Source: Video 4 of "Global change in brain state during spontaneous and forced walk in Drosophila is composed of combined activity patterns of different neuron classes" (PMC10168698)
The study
The authors use fast light field microscopy to record calcium signals across the whole brain of awake, head-fixed adult female Drosophila whose legs are free to move on a ball, and ask how brain activity relates to behaviour in different classes of neurons.

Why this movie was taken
It is the example for serotonergic neurons, one of three aminergic types compared. GCaMP6 (calcium sensor, brighter when calcium rises) is expressed with Trh-Gal4; the GCaMP6 version in this fly is not stated. Left: infrared camera view of the fly on the ball (air-supported or Styrofoam; not stated which). Right: greyscale image of the brain, imaged from the posterior side of the head; summary movies were made as maximum projections of the change in fluorescence relative to baseline (ΔF/F), so it shows change rather than anatomy. The two views were recorded in synchrony. No labels, clock or scale bar; playback is accelerated, and the recording rate and real duration are not given.

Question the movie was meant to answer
Does the calcium signal of serotonergic neurons change with what the fly is doing, and if so where and in which direction?

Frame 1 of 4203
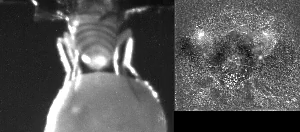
The serotonergic system of this fly is near its baseline, with calcium modestly raised in a few places, while the animal stands or walks with its legs on the ball; one frame cannot separate the two. Serotonergic neurons make serotonin from tryptophan using the hydroxylase encoded by Trh, whose Gal4 line drives GCaMP6 here. In flies they number only about a hundred in the brain, yet their branching arbors reach most neuropils, so a few cells can retune many circuits. When they fire, calcium enters through voltage-gated channels, promotes serotonin release and brightens GCaMP6. In other work, serotonin has been linked to slower walking, feeding and sleep, so a rise or a fall during movement is plausible, and it may differ between regions.

Here two roughly symmetrical lateral patches, one in each hemisphere, sit above baseline, each with a small bright spot that could be a soma or dense arbor. Patches of the central brain between them are below baseline, suggesting that activity is not uniform across the population. The speckle in the ventral midline is probably noise magnified where baseline fluorescence is low. The test is whether these regional signals shift when the legs start or stop moving.

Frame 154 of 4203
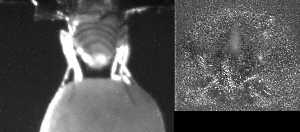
The fly takes one brief step between two held stances, and the serotonergic arbors in both lateral regions fall below baseline with it, then rise well above baseline once it stands still. The opening pose is held at first, so that frame showed standing. As the legs and ball shift, one lateral region darkens first; its partner keeps a few bright spots but darkens too before the step is over, while the central and ventral brain brighten. Sharp ventral edges appear, so brain displacement may contribute to the smallest changes, less easily to two filled regions.

With the legs still again both regions recover, one rising about twice as far as the other, and both then fade to near baseline by the current frame although the legs have not moved. The rise could be rebound from inhibition. The fade without visible stepping suggests that locomotion is not the only drive; internal state, preparation to move or unseen proboscis movement could be others. The regions lie in the outer part of the central brain, close to the optic lobes, which suits the lateral protocerebrum, perhaps its ventrolateral part, better than the mushroom body calyces, which lie nearer the midline. A diffuse midline zone has meanwhile brightened gradually, probably reflecting a different subset of arbors.

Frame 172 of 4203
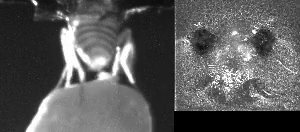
Serotonergic arbors in the two round lateral regions fall well below baseline together as the fly starts moving, while parts of the central brain rise. The legs leave their pose and the ball turns through successive positions in this short interval. Both regions are dark by the time the first new leg position is seen; central patches and a few small spots brighten at the same time and strengthen a little later. The fly is still changing stance now, so this is a longer bout than the earlier single step, and the drop lasts with it.

To fall below baseline, these arbors must have carried some resting calcium, probably from tonic firing. Inhibition of their parent neurons, or presynaptic inhibition of the arbors, could close calcium channels while pumps clear the remainder; slow GCaMP6 kinetics could prolong either change. The same regions rose earlier without leg movement, so they are modulated in both directions, and again with opposite sign to the central brain. Brain displacement probably contributes to the sharp lateral and ventral lines, but explains two filled, symmetrical patches less easily.

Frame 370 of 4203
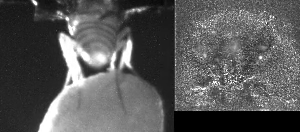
The serotonergic arbors in the two lateral regions recover from their movement-linked drop and resume fluctuating once the fly stands still. The legs make their last shifts and then hold one pose; both regions stay dark until that bout is ending. They then rise above baseline together, subside, rise again and finally fall back, all without visible stepping. By now one is already patchily low.

The first rise could be rebound after inhibition. Its recurrence, and the similar transients before the movement, fit better with bursts from shared or coupled serotonergic inputs during rest. The final fall in an unmoving fly resembles the fade that came just before the previous bout, so it may be preparation or a shift in arousal, though it could also be an ordinary trough. The midline zone returns as an elongated glow, then shrinks to a rounder patch, following its own slower course. Meanwhile a small spot beside one lateral region brightens steadily, with a fainter counterpart opposite. These may be somata or dense arbors, where calcium is accumulating separately from the fluctuating regions.

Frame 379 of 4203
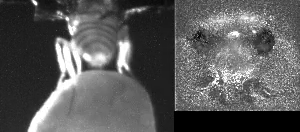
The serotonergic arbors in both round lateral regions drop well below baseline again as the fly moves, while arbors elsewhere rise. The legs leave their long-held stance and the ball shifts with them early in this short interval. By its end both regions are dark, a compact spot on the dorsal midline and a dorsal band are bright, and the central brain glows diffusely.

This repeats the earlier pattern of low lateral regions with raised central ones, which strengthens the link to movement and makes a chance trough in the resting fluctuations less likely. Probably a movement-related signal inhibits the cells or terminals supplying the lateral regions while exciting other serotonergic neurons, though timing alone cannot show which comes first. The paired spots that had been brightening at rest are no longer distinct, so their calcium may also have fallen. Brain displacement could contribute to that loss and to the sharp ventral contrast, but less easily to two matching, filled regions.

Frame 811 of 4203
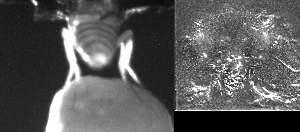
The serotonergic arbors of the two lateral regions go through two further full cycles of recovery and movement-linked suppression and then a strong resting rise. They recover while the legs hold a stance, and one of them fades before the next step begins. As the legs and ball move, both go dark with a central and ventral rise, then recover in a wide held stance. When the fly moves again, over several stance changes, both stay dark while a dorsal band, the central brain and the zones lateral to both regions, perhaps the optic lobes, all brighten. Once it settles, both regions brighten strongly, then fade although the legs and ball barely change.

These repeats strengthen the link to movement: suppression lasts about as long as the bout, and recovery comes as the legs slow or stop. The dorsal and central gains recur but are transient, fading as the legs settle. The last strong rise fits rebound or rest bursts, and shared input to both sides, set partly by internal state, probably drives the swings.

The sharp lines now crossing the brain probably reflect displacement, so small local rises here are unreliable.

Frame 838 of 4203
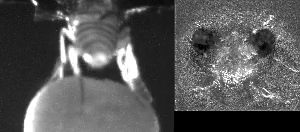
The serotonergic arbors in both round lateral regions are suppressed together once more as the fly makes several steps. The resting rise has already decayed to about baseline while the legs still hold their stance or are only beginning to shift, so that first part could be simple decay or preparation to move. The regions go below baseline once the legs separate and the ball shifts, then darken further through successive leg positions, with some legs blurred by motion now.

The deepening fits sustained inhibition, with calcium extrusion and slow GCaMP6 decay setting the pace. Patchiness inside each region suggests that its arbors lose calcium unequally. The central brain carries a diffuse glow throughout the steps, probably from other serotonergic neurons excited during walking or by associated arousal.

Many of the sharp displacement lines weaken while the paired regions become darker, which strengthens the case that their drop is neural.

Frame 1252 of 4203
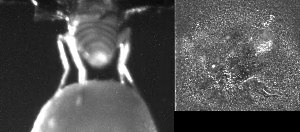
The serotonergic arbors of the lateral regions go through two cycles of rebound and deep suppression, then a recovery that is unequal between hemispheres. Once the steps end both regions rise above baseline in a held stance and slowly decay while the legs stay put. When the legs and ball shift again, both become the darkest so far, joined later by a dorsal band between them. Central and ventral arbors brighten as this bout begins, but the central glow collapses while the lateral regions are still at their lowest. After a partial recovery, stronger on one side, a second bout makes both dark again; the ventral glow outlasts the central one. Both drops support movement-linked inhibition, and the early end of the central glow suggests that it is driven separately.

The dorsal band brightened in earlier bouts, so its sign is not fixed; strong ventral lines suggest that displacement contributes.

As the fly settles, one region brightens first and more strongly, the partner follows, and both fade. Now the first remains patchily raised. Shared input therefore cannot be the whole drive; side-specific input or local terminal control probably adds to it. A small ventrolateral spot, possibly a soma, stays bright independently.

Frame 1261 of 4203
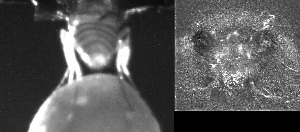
The fly moves again, and its serotonergic arbors switch quickly from the unequal resting state to the movement pattern: lateral calcium falls on both sides, then central calcium builds up. As the legs draw together and the ball shifts, one round region is already dark and its previously bright partner has lost its rise. With the legs repositioned further, the first darkens more, while the partner stays only patchily low.

Both sides fall, but from different starting levels, so a shared movement-linked inhibition probably acts on top of the side-specific drive that made recovery unequal. Residual calcium or sensor decay may keep the second side higher.

Central arbors glow faintly at first, then brighten with several discrete spots near the midline. GCaMP6 usually rises faster than it decays, so this lag probably reflects later or gradually accumulating excitation, perhaps arousal, rather than sensor delay. Sharp ventral lines persist, making displacement a possible contributor to the smallest spots, but less easily to the broad glow.

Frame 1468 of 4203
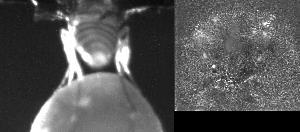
Once the fly settles, its serotonergic neurons return to the resting pattern: the central activation collapses while calcium in the two round lateral regions rebounds and then rises a second time. The legs hold nearly the same pose throughout, so stepping does not pace these swings. The region that had been less suppressed recovers first and more strongly, then both dim, brighten again almost equally and fade. The side bias is therefore temporary, and shared drive, perhaps burst-like, probably dominates the second rise. The first could still be rebound from inhibition.

As that second rise fades, a pair of dorsal patches and a spot at the edge of one lateral region brighten briefly, suggesting that another set of arbors is recruited in both hemispheres. They too have mostly faded now. The small ventrolateral spot stays bright throughout, consistent with a soma holding calcium independently of the arbors.

The midline zone again stands out at rest, but it is grey and unusually smooth, so my earlier reading of it as rising calcium may partly reflect lower noise there.

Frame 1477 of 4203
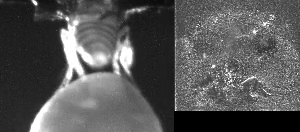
The serotonergic system responds to a small leg adjustment with a weaker, lopsided version of the movement pattern. One pair of legs spreads and the ball turns slightly at the very start, after which the fly holds nearly the same stance. By the current frame, calcium in one round lateral region is clearly below baseline, though its core is less dark, while its partner is only faintly low. Central arbors have not taken on the diffuse glow seen in earlier bouts.

Lateral inhibition may therefore need little movement, whereas central excitation may need longer walking or stronger arousal, or simply more time. The unequal drop could reflect side-specific input, but stronger, curved ventral lines show brain displacement, which could exaggerate it.

The dorsal rise fades on one side, while two compact spots beside the darker region stay bright. These may be active arbors that escape the inhibition, or displaced edges. The ventrolateral spot persists, dimmer.

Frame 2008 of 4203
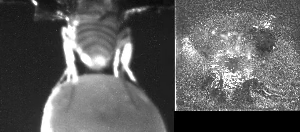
The serotonergic system runs through repeated movement bouts, and the lateral regions fall with every one and rebound between most of them. The lopsided drop first becomes bilateral with a central rise, then recovers. At the next repositioning only the ventral parts of both regions go dark, their dorsal parts brightening, while the central brain and a broad ventral crescent light up; the crescent lingers after the legs settle. A following leg movement brings a different pattern: both regions and the whole dorsal centre between them sink below baseline together. Central excitation is therefore not a fixed partner of lateral loss.

The strongest activation so far follows in a held stance, far greater on one side. With the next steps both go dark around a bright central ring with paired spots; the ventral part of one region then flares as the legs reposition, and both fall again. After another one-sided rise and smaller steps, only the region that had peaked is clearly low now, with the centre bright again. Side-specific drive is prominent, and the dorsal and ventral arbors of one region can move in opposite directions.

The ventral brightening recurs with movement, so my earlier reading of it as noise was probably too dismissive, although displacement lines persist.

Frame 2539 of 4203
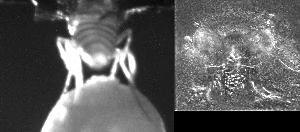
The serotonergic system passes through several separate bouts, in which the lateral regions fall each time but the central response ranges from none to very strong. Both lateral regions first rise in a held stance as the central glow collapses. A small leg shift then lowers both to about baseline with no central gain. After a one-sided rise, longer repositioning makes both regions dark, with little central change at first; only as the steps continue do the central and ventral arbors brighten strongly, while the dorsal parts of the lateral regions begin to recover. Both then rise fully above baseline in a held stance before falling again as legs blur and a ragged part of the ball comes into view. Once more the central and ventral rise builds late in the bout and fades while the lateral regions, joined by a dorsal band, are still low.

Central excitation is therefore not the mirror image of lateral inhibition. Its dependence on continued stepping fits slowly building arousal or drive from longer walking.

Two smaller leg adjustments bring shallower, patchy drops, one mainly on one side, with recovery after each. Both regions are raised now; their bright rims, alongside sharp lines, may partly reflect displacement.

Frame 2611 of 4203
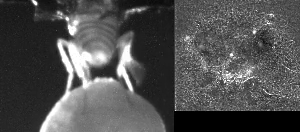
The serotonergic arbors in both lateral regions again go from resting activation to deep suppression, but the central response comes late. While the stance is held, activation is shared between the regions and then tips toward one of them, so side-specific drive persists at rest. Once the legs reposition and the ball turns, both fall far below baseline and stay low in the new stance. A small core inside each is spared, perhaps arbors that escape the inhibition.

The drop is deepest dorsally and laterally, so the ventral arbors are not always the ones that lose most calcium. Displacement lines weaken while both regions stay dark, which favours a neural drop.

Only as one region recovers toward baseline do a ventral crescent and a compact midline spot brighten, with only small leg movements. Delayed arousal or unseen proboscis activity could drive them. Now a leg is blurred by motion; one region is still patchily low and its partner near baseline, so whether this movement brings a further drop cannot yet be judged.

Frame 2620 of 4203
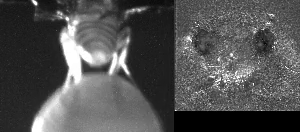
The serotonergic arbors in both lateral regions sink again as the leg movement that was just starting becomes a full change of stance. The legs gather and the ball turns early in the interval, after which the pose is nearly held. By the end both regions are dark and almost matched, each with a slightly less dark core. One had never left its low state, so the larger change is in its partner, and together the two movements probably prolong a single suppression rather than start a fresh one. A short lag fits inhibition followed by calcium clearance and slow GCaMP6 decay.

The central rise was already under way and now broadens across the ventral brain, with a second spot beside the midline. It began during the earlier suppression and continues through this step, so it does not follow the lateral drop in a fixed order, probably because separate inputs drive the two responses. The curved ventral displacement lines fade as both regions darken, which favours a neural drop.

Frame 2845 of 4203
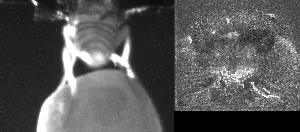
The serotonergic system sinks into the deepest and most widespread central suppression so far, then returns to the movement pattern. After a stance change both lateral regions are still low while two dorsal patches and curved midline arbors brighten over a ventral crescent, although strong displacement lines make part of that rise uncertain. One region then recovers with its partner lagging. With the front of the stance nearly held and only some legs adjusting, possibly grooming, suppression spreads across the lateral regions and the centre between them. Both lateral regions then brighten strongly and almost equally while the centre stays dark, fall again after another small leg change, and make one more brief rise before fading. Displacement lines are weak at the strong peak, which favours neural change.

Lateral loss paired with central gain is therefore only one of several combinations, probably because separate inputs control the two sets. A few midline spots stay less affected, perhaps somata.

Now the legs and ball have repositioned, and the centre recovers with a ventral crescent, which suggests that central calcium follows larger movement or arousal. One side remains lower dorsally.

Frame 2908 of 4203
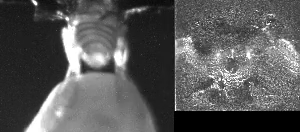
The serotonergic arbors in the lateral regions go through another cycle of suppression, rebound and renewed loss, while other arbors follow different courses. As legs on one side reposition, the lower region darkens further, and dorsal midline spots and a symmetrical central pair brighten. After another stance change the dorsal spots vanish and a dark band replaces them, while both lateral regions return to baseline. They then rise together with the legs held, most on the side that had been lower, which fits rebound after deeper inhibition.

Now the legs are blurred by motion and both regions have lost that rise, although only one is clearly below baseline. The central pair, which had faded during rest, is bright again, so it probably belongs to a movement-excited subset. Outer zones, perhaps the optic lobes, began brightening before this movement and remain raised, though their sharp rims suggest displacement. The ventral crescent persisted through the held stance, which weakens my suggestion that central calcium follows larger movement; lingering arousal or displacement could sustain it.

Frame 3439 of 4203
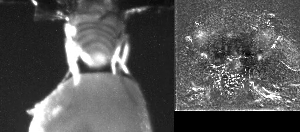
With the fly in its longest hold so far, its serotonergic neurons move into a resting pattern opposite to the movement one: lateral calcium is high and central calcium is low. Once the legs settle, activation becomes very strong in one lateral region, the partner then joins so that both are at their brightest of the movie so far, the partner next dominates, and both finally run down, with smaller one-sided or shared bursts, to a weak rise.

Rebound could explain the first peak, but the later alternation fits side-specific drive on top of shared input better. Because lateral calcium declines although the legs never move, high calcium is not a fixed property of rest; it is greatest soon after movement ends and wanes, through fading drive or adaptation.

The movement-excited central pair disappears and much of the central brain sinks below baseline, remaining low after the lateral regions fade. The two sets are therefore not simply reciprocal; falling arousal may withdraw central drive.

Paired spots just ventral to the lateral regions outlast them, possibly somata clearing calcium slowly. Displacement lines are strong at the first one-sided peak and again at the end, but weak when both regions are brightest and while the centre falls.

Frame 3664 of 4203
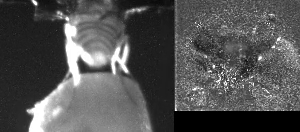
With the visible legs still held in one pose, the serotonergic neurons leave their resting pattern for a weak version of the movement one. Both lateral regions first brighten again, one more strongly, then fade to baseline while the central brain stays low. They make only a small, incomplete recovery later. By the current frame one lateral region is clearly below baseline and its partner is faintly low, while the dorsal part of the centre has risen to a smooth, slightly bright patch. One ventrolateral part of the centre remains dark, so central arbors recover unevenly.

Lateral suppression therefore does not require visible stepping. Arousal, preparation to move, or hidden front-leg or proboscis activity could drive it; shading on the ball changes slightly, so a small unseen movement remains possible. Displacement lines are weaker than at the start, which favours neural change.

The paired ventral spots persist through these swings, so sustained calcium or a fixed displacement edge fits better than my earlier idea of slow clearance.

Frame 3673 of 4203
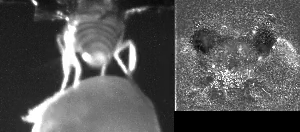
The serotonergic neurons go from the weak, lopsided movement pattern to the full one as the fly ends its long stillness. The legs have taken up a new stance and the ball has shifted before the end of this short interval, and both lateral regions are now clearly below baseline and nearly matched, one keeping a less dark core. The larger drop is in the region that had been only faintly low, so shared inhibition probably overrides the side difference again.

Because one side was low before visible stepping, the earlier dip may have been preparation or arousal leading into this bout, though a hidden leg movement remains possible.

The central arbors recover at the same time: the dark ventrolateral part returns to about baseline, and a faint, diffuse glow with small midline spots replaces the smooth dorsal patch. This fits returning central drive after rest. The ventral midline also brightens, but its coarse speckle makes that rise less certain. The outer zone's sharper rim suggests some displacement, which explains two filled, matching drops poorly.

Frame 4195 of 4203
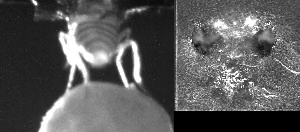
The serotonergic system ends by repeating its cycle, with growing differences between the two sides. The bout that ended the long hold continues, and both lateral regions reach a deep low under a strong central and ventral rise. They rebound as the fly settles, one earlier than the other, while the dorsal centre darkens. As legs blur and the ball turns again, one region goes fully dark but its partner keeps a bright core in a dark rim, and the centre and ventral brain brighten strongly. When the legs gather, that partner flares far above the other and fades. Small leg adjustments then bring a second bilateral low, longer and deeper on the side that had flared, before the same region peaks again in a nearly held pose. Side-specific drive therefore acts both at rest and around movement.

Now the legs have shifted again and that peak is gone. The ventral parts of both regions are darkest and the dorsal parts partly spared, so suppression varies among arbors. Two dorsal patches beside the midline brighten strongly, as they did around some earlier stance changes. A dorsal brain shift could mimic such an opposition, and curved displacement lines persist, but filled paired patches favour some neural rise.

Across the movie, a fall in the lateral regions is the most repeatable correlate of movement; central gain is more variable.

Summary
The fly's serotonergic neurons behave as at least two partly independent sets. One supplies a pair of round regions in the outer central brain, close to the optic lobes, probably in the lateral protocerebrum rather than the mushroom body calyces. At every one of 18 movement onsets that followed a quieter period, both regions fell, and all but one took them below baseline (for example 172, 379, 838, 2620, 3673). They recover as the legs slow or stop and often overshoot. During a hold, calcium rises and falls in bursts, often together but sometimes mostly on one side, and in the longest hold it runs down to near baseline without stepping (2908–3664). The arbors therefore probably carry tonic calcium that movement-linked inhibition removes, at a pace set by clearance and GCaMP6 decay.

Central and ventral arbors usually brighten with movement (172, 379, 838, 1261), but the central gain can build late, collapse while the lateral regions are still low, be absent, or give way to central loss (1008–1050, 1477–2008, 2008–2539, 2620–2845). It sinks during the long hold (3439). Separate inputs, perhaps reflecting arousal, probably drive it.

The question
The movie largely answers this for one fly. Serotonergic calcium changes with behaviour, and the direction depends on region: lateral arbors fall around leg movement, while central and ventral arbors usually rise. Strongly low lateral calcium was almost never seen apart from leg movement. The reverse does not hold: high lateral calcium is not fixed at rest, and small adjustments can give shallow or one-sided drops (1477, 2473–2497).

Stance changes, walking and grooming are hard to separate, and without a clock or calibrated ball speed neither latency in seconds nor causal order can be established. Displacement lines make small or ventral changes uncertain (811, 2845), but sampled frames of the dopaminergic and Tdc2 movies show no such paired round regions. One fly cannot show how general the pattern is.

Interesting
1. Lateral calcium was often already declining before visible stepping (13 of 18 onsets, including before 161, 377 and 3673), more than in matched still periods. This could be preparation, arousal, a hidden front-leg movement or a small timing offset between cameras. Confidence is moderate in the decline, low in its cause. Film all legs and the proboscis and align calcium to many onsets.

2. Resting activity differs between hemispheres and the favoured side alternates (1252, 1468, 2908–3439), whereas movement usually makes both sides low. Side-specific input may act beneath shared inhibition. I am fairly confident of the asymmetry, less of its cause. Correlate left–right differences with turning, and compare with a calcium-insensitive fluorophore.

3. Dorsal and ventral parts of one lateral region can change in opposite directions (1593–1641), and dorsal patches can brighten while lateral arbors darken (4195). Distinct cell types or local control of terminals could produce this; in other work one serotonergic cell pair is inhibited by odours in the antennal lobe but excited in the lateral horn (PMC6660217). Confidence is moderate, because a brain shift could mimic it. Image split-Gal4 subsets with a reference fluorophore, and record voltage to separate reduced firing from presynaptic inhibition.

